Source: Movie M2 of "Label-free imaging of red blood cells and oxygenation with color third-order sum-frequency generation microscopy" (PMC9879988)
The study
The authors develop a label-free multiphoton microscopy that overlaps two pulsed infrared beams (1045 and 1300 nm) and records three signals at once: third-order sum-frequency generation (TSFG) at 373 and 401 nm and third-harmonic generation (THG) at 433 nm. These signals arise at interfaces and optical heterogeneities; 401 and 433 nm lie near the haemoglobin Soret absorption band, 373 nm away from it.

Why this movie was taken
To test the method on moving blood in live, anaesthetised 2 days post fertilization zebrafish embryos (casper, depigmented), mounted on their side. No dye or fluorescent marker is used. The region includes the dorsal aorta (upper vessel, nearer the notochord) and the posterior cardinal vein (lower). Left column: 373, 401 and 433 nm channels. Right column: binary red blood cell (RBC) mask computed from the three channels within a vessel mask; RBC segmentation; segmentation in red-yellow over a grey time projection of the 373 nm channel. Point-scanned, about 5 µs per pixel; 30 frames, clock 0.0 to 32.9 s, about 1.1 s apart. Scale bar probably 50 µm (from the matching figure).

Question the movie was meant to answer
How do the vessels and their contents appear in each channel over time, and what does the computed mask pick out?

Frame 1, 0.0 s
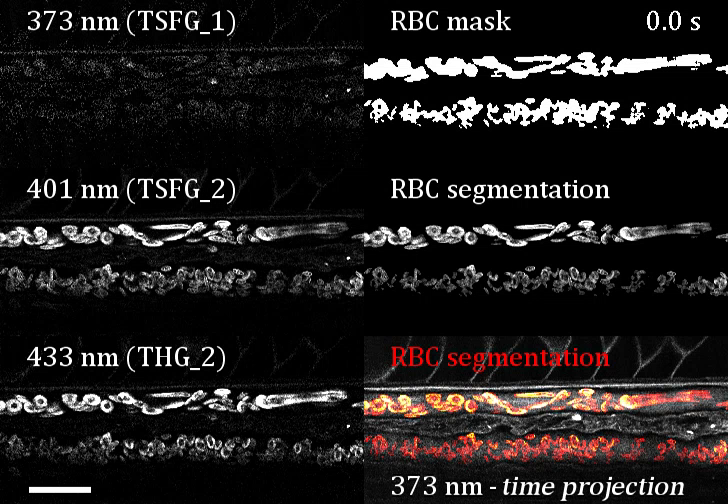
The trunk circulation of this 2-day-old embryo is a simple loop: the heart drives blood tailward through the dorsal aorta, beneath the notochord, and the posterior cardinal vein carries it back. At this age the red cells are normally primitive, nucleated erythrocytes packed with haemoglobin. The experiment asks whether haemoglobin can serve as their built-in label: 401 and 433 nm lie near its Soret band and should be enhanced by resonance, while 373 nm should mainly report interfaces.

Both vessels are already filled with red cells. They are strong at 401 and 433 nm but barely rise above noise at 373 nm, as expected if haemoglobin drives the contrast. Many look like rings, probably a haemoglobin-rich cytoplasm around a nucleus. Aortic cells range from round to long streaks and slanted bands, most likely because pulsatile flow moves them while the beam scans line by line, so these are not true cell shapes. Venous cells are dimmer, crowded and less stretched, consistent with slower or steadier flow, or with movement against the scan.

The mask picks out red cells but fuses neighbours, and breaks up in the vein. It leaves out the notochord, whose cell borders branch above the aorta in the 373 nm projection, and the tissue between the vessels, but this is no test of specificity because it was computed only inside the vessels.

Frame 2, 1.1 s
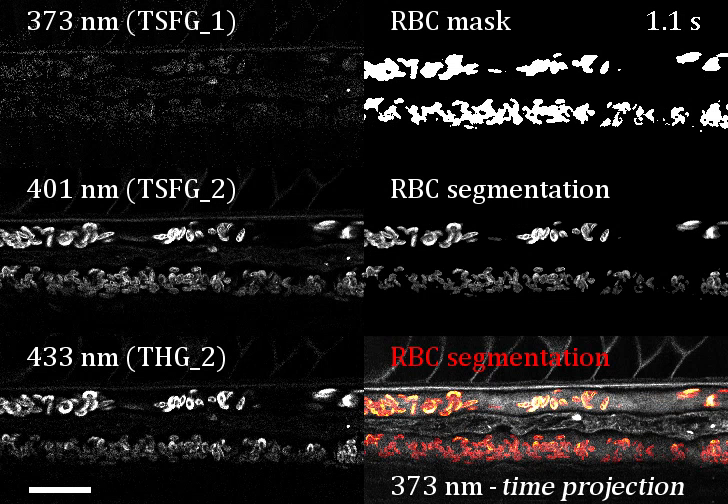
Circulation has replaced the cells in the aorta within 1.1 s: no individual red cell or cluster can be matched to the previous frame, while the notochord border and the tissue between the vessels hold still, so this is flow and not movement of the embryo. The frame interval is too long to give speed or direction.

The new aortic cells come in clumps separated by cell-free stretches, which stay dark at 401 and 433 nm. Plasma therefore adds little signal, and the mask correctly leaves these gaps empty. Most cells are now compact ovals or rings rather than long streaks. Cells cannot change shape this way within a second, which supports scan distortion as the source of the earlier shapes, but compactness alone does not say whether these cells moved slowly.

The vein also holds a new arrangement but stays crowded and dim. Its mask thins again along much the same stretch, possibly because the signal is weaker there. Faint 373 nm patches coincide with the aortic clumps, so red cells are not wholly silent in that channel.

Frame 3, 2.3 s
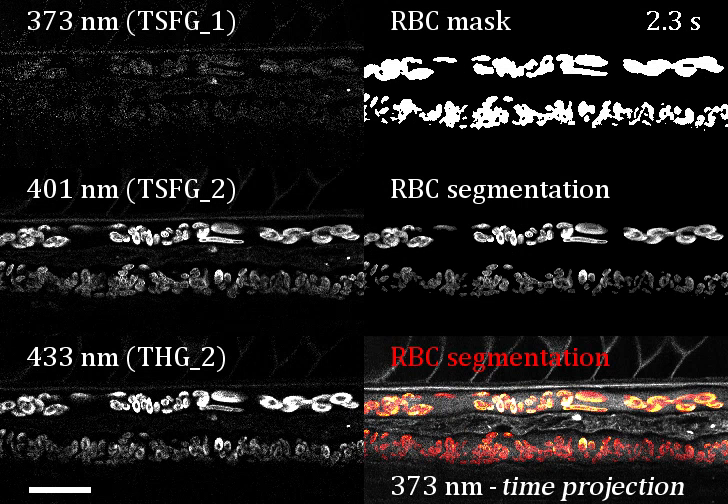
Blood flow has again replaced the cells in both vessels, and the aorta now holds compact ovals beside strongly stretched cells, so one heartbeat phase cannot set the shapes in a whole frame. Probably the beam steps slowly along the vessel, at about 0.26 mm/s if it covers the imaged length in 1.1 s, so position also encodes time. Cells moving with the scan at close to that pace are drawn out, while much slower or much faster ones stay compact. The long flat oval and thin streak lie side by side and end at the same level along the aorta, which fits. Apparent spacing, and so the size of cell-free gaps, would be distorted too.

Venous cells remain crowded and dim, many narrow along the vessel, as expected if they move against the scan. The stretch where the mask had thinned is now fuller, so passing cell density probably contributed, not just weak signal.

At 373 nm the stretched aortic cells show faint outlines, consistent with a weak interface signal.

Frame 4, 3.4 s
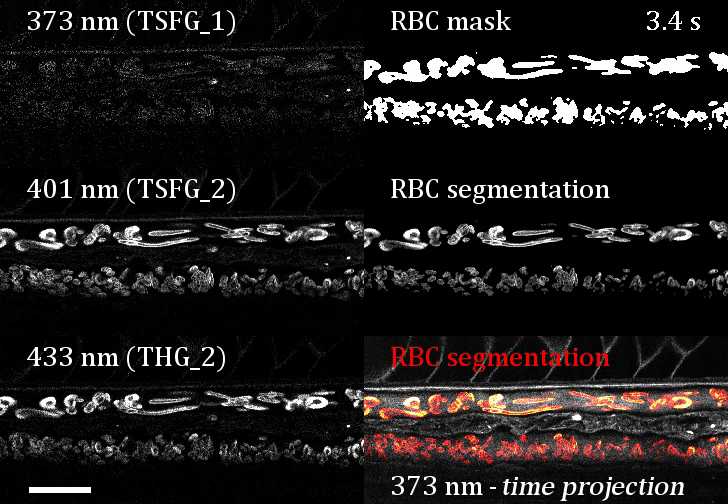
Pulsatile flow has brought another set of red cells into the aorta, and compact rings and bent or paired cells now alternate with long streaks along it. If the beam does step along the vessel, this is what a frame lasting about one or more heartbeats should record: cells are drawn out whenever the changing flow comes close to the beam's pace, and stay compact when it is well below or above it. In other work, hearts of this age beat about two to three times per second (162 beats per minute in PMC10721208), though anaesthesia can slow them.

The longest streak spans about 60 µm if the bar is 50 µm, far too long for one undistorted erythrocyte. Its curve, and the slanted, crossing streaks nearby, suggest that cells also shift across the lumen as they are carried along. Many streaks have bright borders and a darker core at 401 and 433 nm, probably haemoglobin-rich cytoplasm around a nucleus, drawn out together. Faint outlines at 373 nm suggest that interfaces add a little.

Venous cells remain dim, crowded and unstretched. The mask fuses a dense venous cluster but fragments beside it, and it fuses crossing aortic cells, so it maps red cells without counting them.

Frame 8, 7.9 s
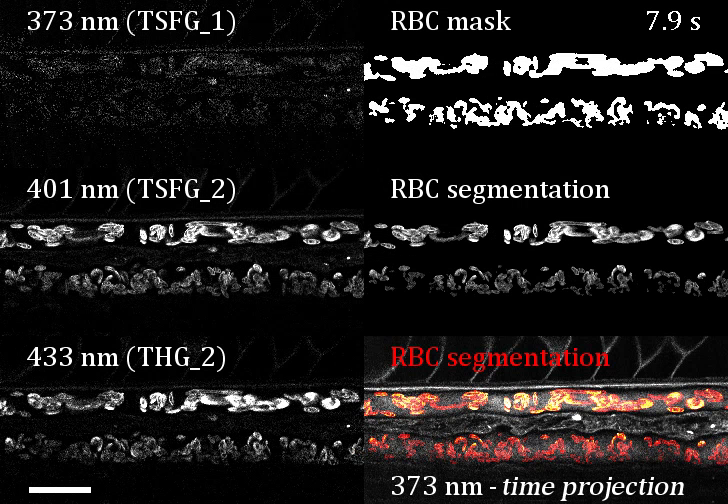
The heart kept delivering fresh red cells throughout these 4.5 s, and none can be followed from one scan to the next. The strongly stretched aortic cells turned up at different places along the vessel each time, beside compact ones, while the vessel borders held still. A fixed narrowing would stretch cells at the same spot, so this favours heartbeat phase drifting relative to the scan.

Now a long flat band lies mid-aorta next to a few cells that are unusually narrow along the vessel. These may be flattened erythrocytes seen edge-on, cells moving briefly against the scan, or cells far outpacing it; one frame cannot decide.

The vein has become patchier, with short cell-free gaps between clusters of bent and hooked cells. Venous return therefore carries an uneven cell load, as the aorta does, though scan distortion also alters apparent spacing. The mask follows these gaps but still merges touching aortic cells. At 373 nm, aortic cells remain only faint.

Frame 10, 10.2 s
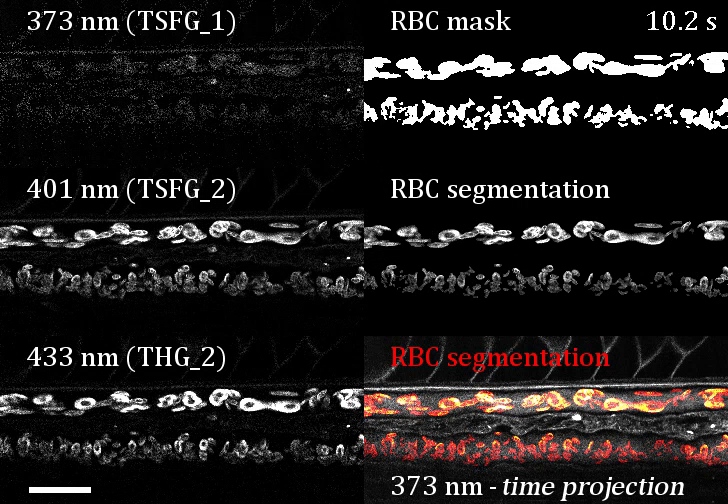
The heart's pulse carried a dense group of red cells through the aorta: about a second before the current frame, several long streaks lay side by side, spanning much of the lumen and stretched over a shared segment. Neighbouring cells were thus probably swept along together at similar speed, close to the beam's own pace, as the beam-stepping explanation predicts. The mask fused them into a single block.

Now the aorta holds mostly compact rings and ovals, with one dumbbell about 50 µm long. It ends level with the thin streak above it, again suggesting that cells across the lumen left the beam's pace at the same moment. The dumbbell may be one cell whose speed matched the beam only for part of its passage, or two overlapping cells. Dark centres are clear in the compact cells at 401 and 433 nm, supporting a nucleus within haemoglobin-rich cytoplasm.

The vein has refilled with small upright ovals and rings, so its earlier gaps were passing variations in cell load. No streaks like the aortic ones appear there, consistent with its gentler pulse or with flow against the scan.

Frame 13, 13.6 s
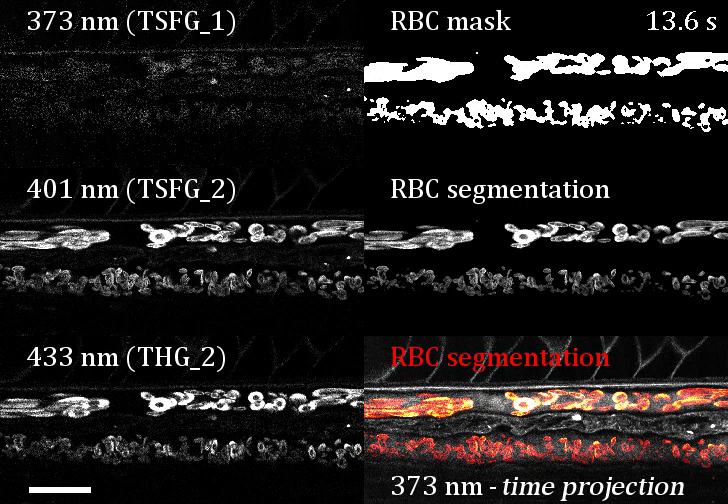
The heart kept replacing the aortic red cells, and stretched cells now appear twice along the vessel: long parallel streaks lie at both ends of the imaged stretch, with mostly compact rings and ovals between. About a second earlier, streaked and compact stretches also alternated. If the beam does step along the vessel, flow came close to its pace twice during this scan. That could be two heartbeats, or the rise and fall of one, so it gives no reliable rate.

A gap about 25 µm long, by the assumed scale, is empty across the whole lumen. It is also darker at 373 nm than the aortic stretches on either side, so the faint signal in that channel comes largely from red cells, not plasma. The lumen stays grey there in the projection because the projection accumulates cells that passed at other times.

Venous cells remain crowded and unstretched. The mask again breaks up along one stretch where rings are still visible at 401 and 433 nm, so it probably misses dim cells there; passing density alone is not enough. In the aorta it fuses the parallel streaks into one block.

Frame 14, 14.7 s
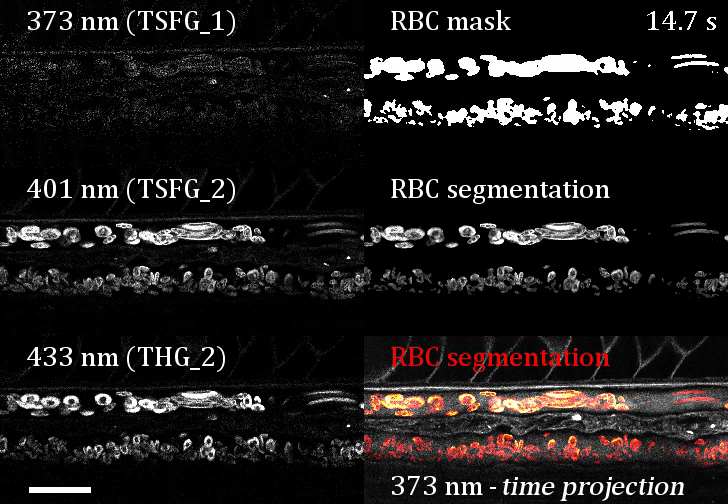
Pulsatile flow has brought a new train of red cells into the aorta, ranging from compact rings to a nested bundle of long cells about mid-vessel. Beyond a gap that is nearly empty across the lumen lie two thin, parallel arched streaks. Bundle and arches are roughly 100 µm apart by the assumed scale. If the beam sweeps the imaged length in about 1.1 s, flow matched its pace at two moments about 0.4 s apart. If each belongs to a separate heartbeat, that is about 2.5 beats per second. That is a guess, but it fits the known range; the wider spacing in the previous frame could mean that an intermediate beat left little stretching.

The arches may be two cells or the opposite borders of one stretched cell; the mask keeps them as separate lines. At 373 nm the bundle now shows traceable outlines, strengthening the case for interface signal from red cells.

Venous cells again look dim and sparse along much the same stretch where the mask broke up before, favouring a local loss of signal, perhaps from depth or overlying tissue.

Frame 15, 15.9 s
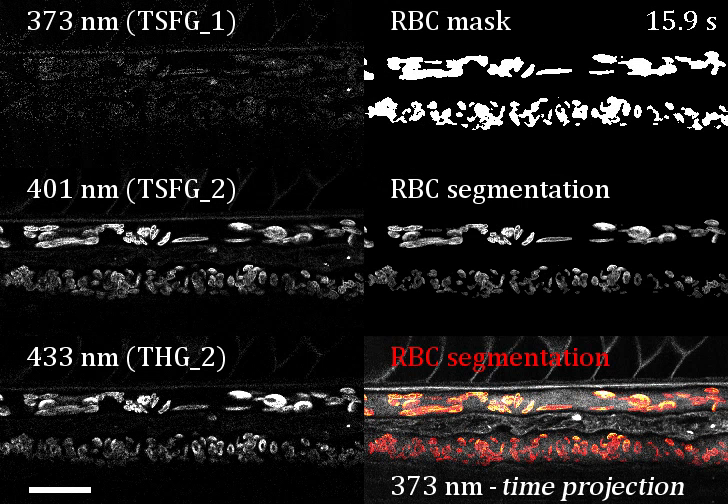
The heart has again replaced the aortic red cells, and this set is looser: the dense nested bundle has given way to mostly separate cells, and the previous large gap now holds cells, so cell load in the aorta varies from scan to scan.

About mid-vessel, narrow, tilted cells lie right beside a thin spindle about 30 µm long. If the beam steps along the vessel at the assumed rate, flow changed within a few tens of milliseconds, as at the start or end of a heartbeat's ejection phase; the unknown scan direction leaves open which. Narrow cells here could also be flattened erythrocytes seen edge-on. The spindle is faintly outlined at 373 nm too.

Venous cells stay crowded and unstretched. More now occupy the stretch that looked sparse, but they remain dim, so both passing density and local signal loss probably matter. One venous ring keeps an open centre in the mask, so the mask can follow the haemoglobin-rich rim rather than the whole cell.

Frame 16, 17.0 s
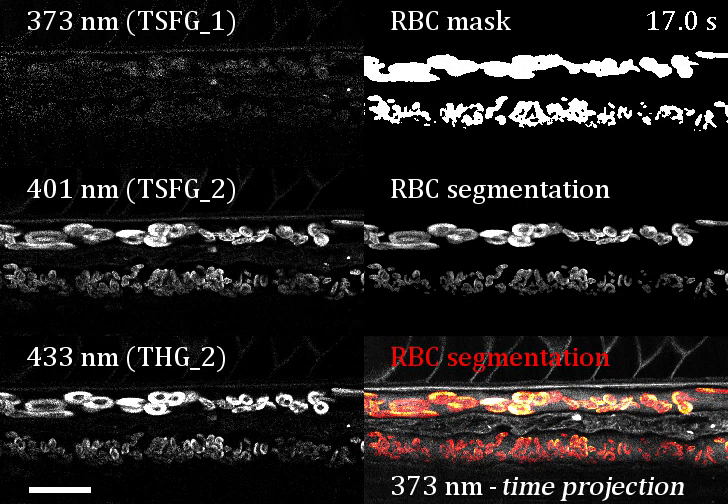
Aortic flow has carried in a denser train of red cells, replacing the loose set of a second ago with an almost unbroken chain along most of the vessel. Their stretching now falls off gradually: an oval about 35 µm long (assumed scale) beside a longer streak, then ovals near 25 µm, rings under 20 µm and small compact cells. If the beam steps along the vessel, this probably records speed changing smoothly within a heartbeat, falling or rising depending on scan direction.

The longest oval keeps an outer rim and an inner outline stretched together, as expected for a distorted nucleated cell, though overlapping cells could look similar. Another thin streak lies at the far end, about 0.9 s away by the earlier timing assumption, so my guess of 2.5 beats per second is weakened.

Venous cells have rearranged into clusters with gaps, still dim and unstretched. The mask fuses the aortic chain but leaves open centres in the vein, so its area cannot simply be compared between vessels as cell load.

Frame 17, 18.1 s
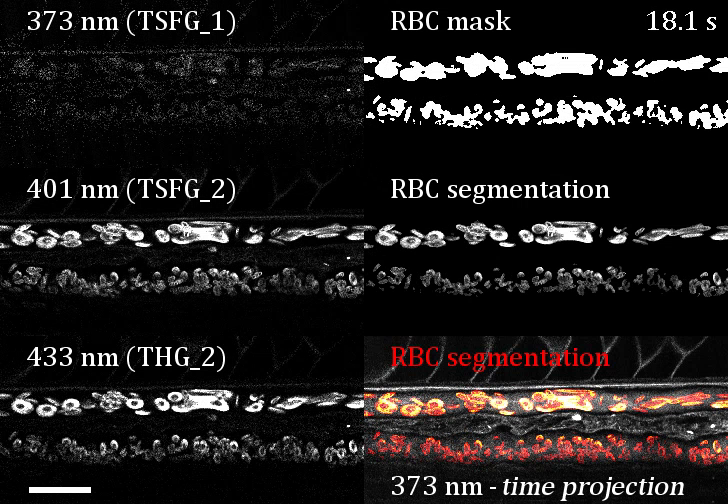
The heart's pulse has swept a new set of red cells through the aorta, and the smooth gradient in stretching is gone. Rings and short ovals lead up to a dumbbell about 45 µm long (assumed scale), with a parallel streak beside it ending at nearly the same level. This resembles the dumbbell at 10.2 s, so a repeatable sequence, in which flow briefly matches the beam's pace with a mismatch before and after, becomes more likely than chance overlap, although two cells could still contribute. A narrow upright sliver lies just past its end, as expected if flow briefly reversed or far outpaced the beam there, or if a flattened cell passed edge-on.

Farther along, slanted, crossing streaks are probably cells changing position across the lumen during another period of matched speed. The ragged edges of one cluster and of the dumbbell's near end may record cells shifting or tumbling between scan lines. The streaks are again faintly outlined at 373 nm.

Venous cells have rearranged into hooked clusters, still dim and unstretched. The mask fuses the dumbbell, its streak and a neighbouring ring, but leaves the sliver separate.

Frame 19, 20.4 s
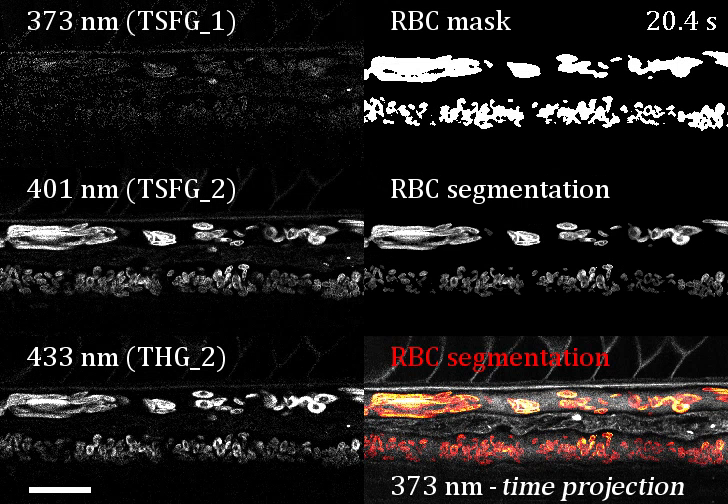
Flow has again replaced all the aortic red cells, and a lumen-filling bundle of nested cells, about 90 µm long by the assumed scale, is now followed by sparse clumps and clear plasma gaps. If the beam steps along the vessel in about 1.1 s, it spent roughly 0.3 s on this bundle, so these cells probably kept near its pace, about 0.25 mm/s, over that time. That would be a gentle phase of the beat: in other work, aortic cells at 48 hours peaked near 2.5 mm/s, or 1.5 mm/s under heavy anaesthesia (PMC1955438). Cells overtaking the beam could look compact or folded. The tightly folded zigzag of cells a second earlier, beside long streaks, may record such speed swings, although crowded, tumbling cells could look similar.

The isolated aortic clump is traceable at 373 nm, again showing that red cells give some signal there. The vein stays crowded and unstretched; its mask thins along the usual dim stretch and leaves slits inside the aortic bundle.

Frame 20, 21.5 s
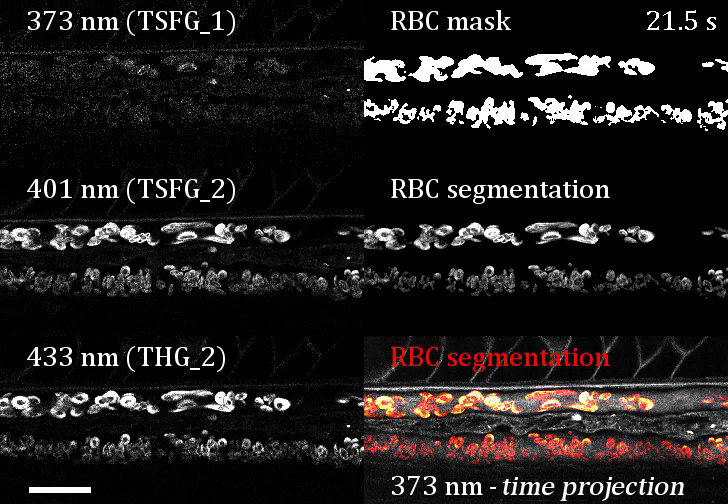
The heart has sent a new set of red cells through the aorta: the lumen-filling bundle is gone, compact rings and clumps lead up to a few stretched cells, and farther along a cell-free gap spans about 35 µm (assumed scale). Heartbeat phase alone cannot explain these shapes. An oval about 40 µm long lies near the notochord-side wall directly above one less than half its length, so the beam probably sampled both at nearly the same moment. They may have moved at different speeds, since near the beam's pace a modest difference changes recorded length greatly. Slower flow near the wall is one possible cause, but in other work cells at the centre and edge of the aorta reached the same peak speed at this age (PMC1955438), so differences in size or orientation are as likely.

In the vein, a dense cluster ends abruptly at a straight edge across the vessel. Scan lines running across the vessel would cut cells this way if flow suddenly changed, so venous return may be more pulsatile than I suggested; a chance gap remains possible.

At 373 nm the shorter oval is traceable and the aortic gap dark, again pointing to red cells, not plasma. The mask follows that gap but fuses the stretched cells.

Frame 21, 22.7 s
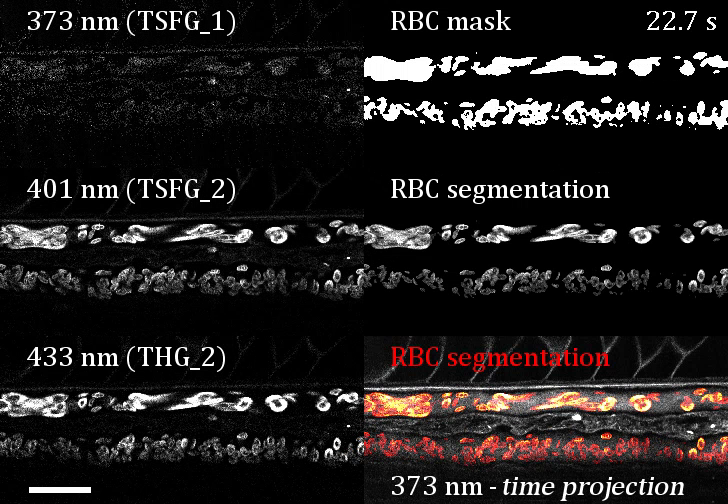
Flow has again replaced the red cells in both vessels, and the aorta now carries a lumen-filling bundle about 55 µm long (assumed scale), then small separate cells, slanted streaks and isolated rings. The bundle narrows midway while the vessel borders hold still, so its cells probably shifted toward the vessel axis and back as they were swept along.

The small cells just beyond are reduced across the lumen as well as along it. Beam stepping along the vessel would mainly alter length, so they are more likely flattened erythrocytes seen near edge-on, or cells only partly in the focal plane. One streak near the notochord-side wall fades gradually, as if its cell left focus.

Venous cells show no straight cut this time, so my suggestion of a pulsatile vein gains no support. A few venous ovals are bright among dim neighbours, suggesting that depth or orientation affects their signal cell by cell. The mask turns the aortic bundle into a solid block, although internal outlines remain visible at 401 nm.

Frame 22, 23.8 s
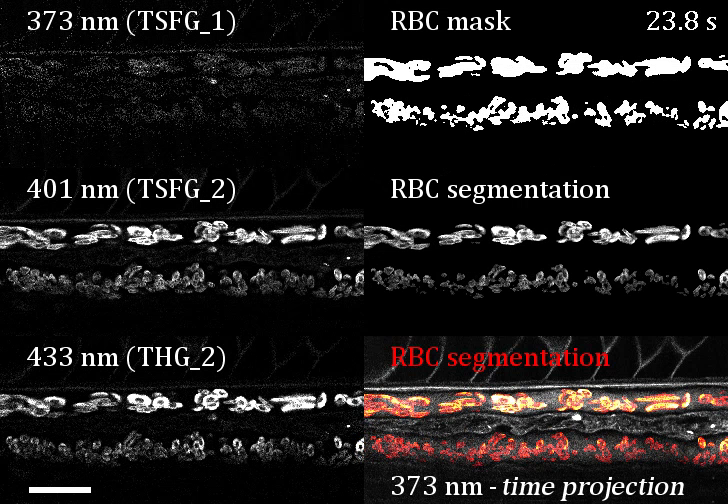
Pulsatile flow has again replaced the aortic red cells, which now travel as seven or so clumps of a few cells each, separated by short plasma gaps. Near one end, two parallel stretched cells about 40 µm long (assumed scale) end together, and a narrow upright sliver lies just beyond them. The same pairing appeared at 18.1 s, so a sharp speed change between heartbeat phases becomes more likely than a chance edge-on cell, though the scan direction still hides which came first. Mid-vessel, compact rings overlap in a rosette, probably crowded cells at slightly different depths, sampled out of step with the beam. Several clumps are faintly visible at 373 nm.

In the vein, new cells are again brightest at the same end of the imaged stretch, so local depth or overlying tissue probably matters more than the cell-by-cell differences I stressed. The mask drops dim venous cells still visible at 401 and 433 nm, and merges cells within aortic clumps while keeping most plasma gaps.

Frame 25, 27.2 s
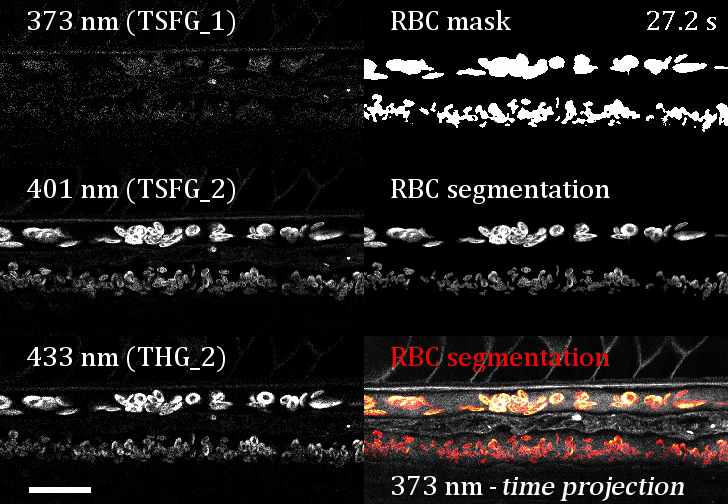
Over these 3.4 s the aorta went from carrying an almost unbroken chain of red cells to carrying separate clumps divided by plasma gaps, so cell load still varies from scan to scan. Its longest cell measured about 50 µm (assumed scale) a second ago; now no single cell clearly exceeds about 25 µm. Two nearly circular rings are about 12 µm across, close to the size of an embryonic erythrocyte. They probably moved little while the beam crossed them, as expected in slow phases of the heartbeat, although cells at twice the beam's pace would also keep their length. Their dark centres again fit a nucleus within haemoglobin-rich cytoplasm. Tangled cells mid-vessel could be crowded, tumbling or sampled through changing flow. Several aortic clumps are faintly visible at 373 nm.

Venous cells remain small, crowded and dim. The end that looked brightest at 23.8 s is still somewhat brighter than the rest, but stands out less, so cell-by-cell differences in focus or orientation probably add to a local effect. The mask fills the aortic rings' dark centres yet preserves plasma gaps, so it marks whole cells there, not haemoglobin alone.

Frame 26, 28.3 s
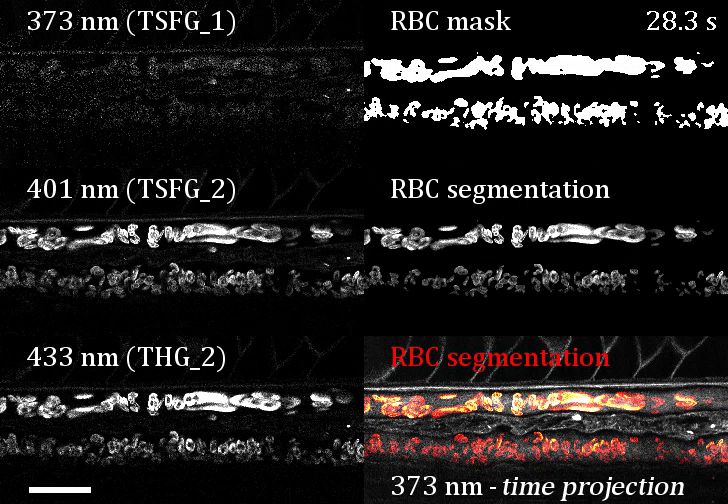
Flow has again replaced the aortic red cells. A cell about 35 µm long (assumed scale) now leads into a row of narrow, upright cells, followed by a bundle about 80 µm long. If the beam steps along the vessel, this row needs more than slowing, which would only return cells to their true shape: cells would be narrowed by moving against the beam or by far outpacing it.

Both are plausible. In other work at this age, aortic cells peak at 1.5–2.5 mm/s, several times the beam's estimated 0.26 mm/s, and briefly move backward within a beat (PMC1955438). The narrow cells may therefore record peak flow, or a short reversal, between two moments of matched speed. One heartbeat could then produce both stretched groups, making my 2.5 beats per second unreliable. Edge-on cells remain possible.

The bundle is traceable at 373 nm. More venous cells now show as open rings, perhaps because of slower flow or orientation; the mask still fragments them while fusing the aortic bundle.

